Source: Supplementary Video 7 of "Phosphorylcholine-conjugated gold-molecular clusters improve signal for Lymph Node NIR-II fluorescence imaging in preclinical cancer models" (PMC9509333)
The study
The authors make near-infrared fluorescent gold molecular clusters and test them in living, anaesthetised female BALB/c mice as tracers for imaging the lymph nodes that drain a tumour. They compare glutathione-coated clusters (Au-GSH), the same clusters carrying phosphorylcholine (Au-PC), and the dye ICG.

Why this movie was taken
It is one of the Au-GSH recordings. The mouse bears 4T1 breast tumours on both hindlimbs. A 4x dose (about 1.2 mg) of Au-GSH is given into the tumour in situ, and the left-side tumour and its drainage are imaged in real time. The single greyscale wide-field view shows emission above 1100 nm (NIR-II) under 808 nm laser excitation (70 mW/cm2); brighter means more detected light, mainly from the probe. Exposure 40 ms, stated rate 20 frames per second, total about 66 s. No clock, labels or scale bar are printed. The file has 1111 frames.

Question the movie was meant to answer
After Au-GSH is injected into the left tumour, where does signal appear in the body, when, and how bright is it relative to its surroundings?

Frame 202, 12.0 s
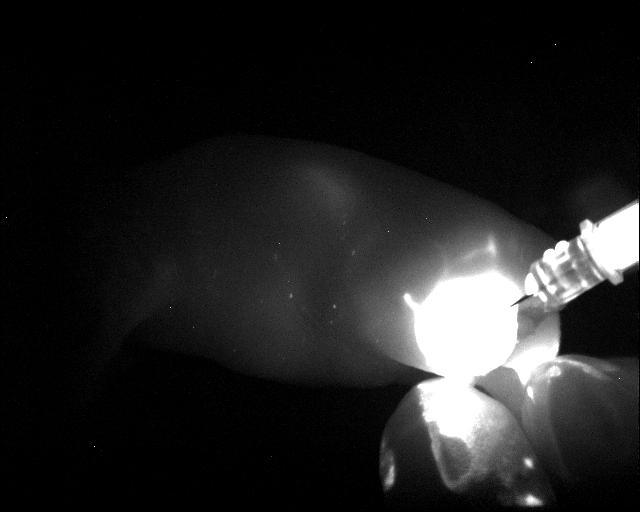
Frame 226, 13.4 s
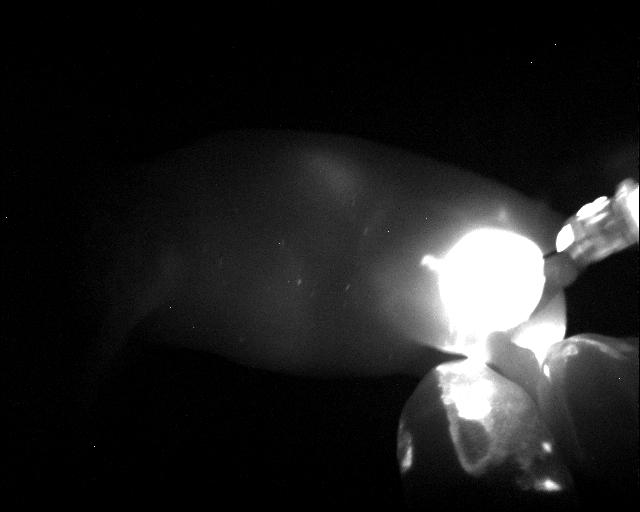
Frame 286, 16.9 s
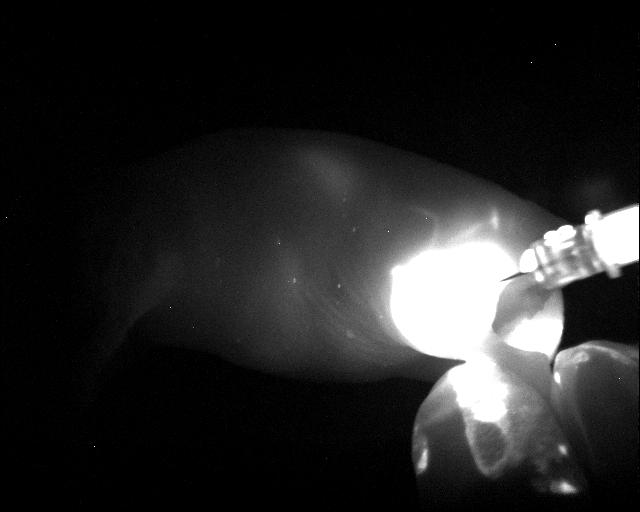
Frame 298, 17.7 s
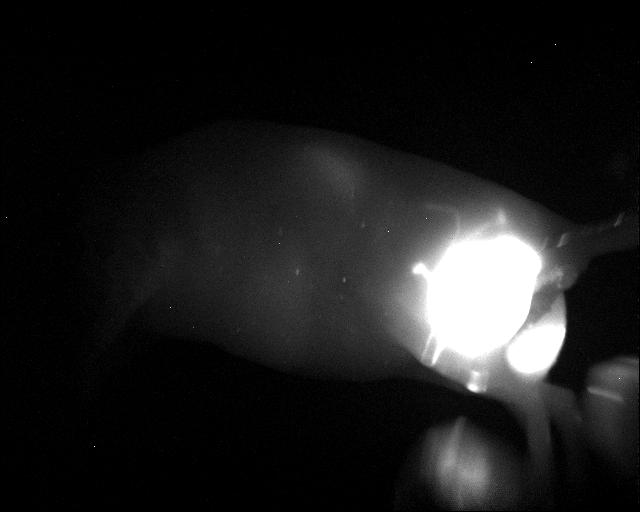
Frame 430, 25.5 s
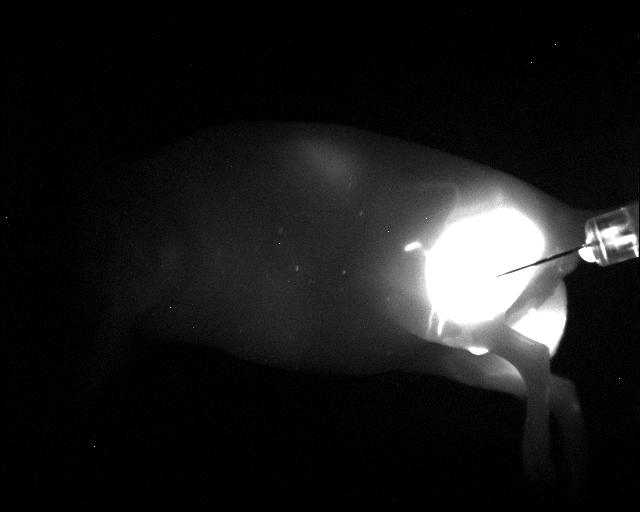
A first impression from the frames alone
Bright tip on a thin dim neck persists: held-up lymphatic segment or edge of a node. Seen: the spur emerges at 8.7 s and later has a saturated tip joined to the tumour by a thinner, dimmer, bent neck. It keeps this form through stretching and wiping to 66.0 s. Known: collecting lymphatics are divided by valves, and the inguinal node is expected on the flank just ahead of the hindlimb. Inference: probe may collect in one valve-bounded segment, at a vessel bend toward the surface, or at the edge of a small node. A narrow bar looks more like a vessel than a node, but a partly filled node could look like this.

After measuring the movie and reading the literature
Bright stub beside tumour stays put; cause unclear
After tracer was injected into a mouse leg tumour, a short vessel-like stub beside it stayed bright at its far end for about a minute without moving along the skin, but the film cannot show whether tracer was held up there, or the stub simply lies nearer the surface, widens, or is a node edge or vein.

The central test came out against a simple held-up reading. If tracer were trapped in the tip while the neck drained, the neck's excess over nearby glare should fall. In the still stretch it slipped from at least 45-58 to 30-37 counts, but tumour glare fell over the same frames, and the excess then rose to 67-110 in 15 of 15 later samples. Much of the raw dimming of the neck is loss of glare. My earlier statement that the neck emptied is withdrawn.

The spur itself is real. A smooth tumour edge at frames 137-141 becomes a clear spur by 147, while fingers press the leg. It bends with the skin and persists after three wiping passes. Its end reads at least 251 of 255 in 32 of 33 samples, though its saturated area shrinks, so real changes in tracer are hidden by clipping. From frame 531 the neck is dimmer than the tip in 15 of 15 samples.

The end does not travel. It lies 60-75 pixels from a skin speck in 22 of 25 samples; the 3 exceptions, 83-85 pixels, are frames with the leg pulled. The saturated tumour rim moves from 70 to 100 pixels from that speck, which exposes the neck.

Other movies do not repeat the pattern clearly, 0 of 5. Movie 1 has a similar bulb by eye. Movie 6 shows the reverse, a bright near part and a fading far part. Movies 8, 9 and 11 show none, though glare may hide one.

A vessel in tissue is likely from shape alone. What makes the tip bright is untested. A lymphatic stretch with a fixed stop (about 0.35) and a vessel surfacing or widening at its tip (0.30) are nearly equal; a node edge (0.17), vein (0.10) and tracer in loose tissue or on skin (0.07) remain. Valved flank lymphatics are known, as is the route through the thigh to the inguinal node, but neither identifies this stub.

The source paper reports node uptake and shows no panel of this stub among those opened: Fig. 3 and Supplementary Figs 12, 13 and 14. In Supplementary Fig. 13c glare hides the region.

This is one spur in one tumour of one mouse. Unclipped imaging for 10-30 minutes, skin marking and dissection with vessel and node stains would separate the readings.

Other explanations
1) A vessel that surfaces or widens at the tip, with a deeper or narrower neck, 0.30. For: a dim neck hidden early by glare and exposed as the rim withdraws fits checks with no tracer hold-up. Against: the neck is not reliably broader.
2) Edge of, or entry to, the inguinal node, 0.17. For: paper labels a node just head-side of tumours at 3-10 min. Against: stays a narrow bar to 66 s.
3) Vein with tracer, 0.10. For: kidney signal and renal clearance in the paper show tracer reaches blood. Against: patent venous flow should not leave a fixed bright end.
4) Tracer on skin or in loose tissue, 0.07. For: leaks elsewhere, e.g. Movie 11. Against: persists after wiping; loose-tissue tracer is untested.
5) Camera artefact, about 0.01: it moves and bends with tissue; clipping does, however, affect the brightness contrast.

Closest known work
PMC4785392 (opened in part) is nearest: NIR imaging of the valved flank collecting lymphatic in mice, with lymphangion contraction and valve action. Same: NIR tracer in a collector of this region. Differs: exposed skin flap, tracer infused into the node, no tumour. PMC5935665 (opened in part): BALB/c hindlimb lymphatic map, superficial medial route to the inguinal node; no tumour injection. PMC9509333 (source, opened in part): node uptake. Others seen only as abstract openings. Left as new: only a description of one fixed bright-ended stub beside one injected tumour, cause unproven.

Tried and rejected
My first report said the neck was saturated at first and then emptied. The glare-controlled test does not support that and I withdraw it; I also withdraw the use of it against a surfacing bend. Two automatic landmark trackers gave scattered distances from wrong specks and are not used; the 25 positions in a check start from hand-picked specks. A check printed nothing. A check's dorsal-spot readout locked on the tumour in some late frames and is not used. The repeat-frame check was uninformative. Contraction rhythm was not measured.

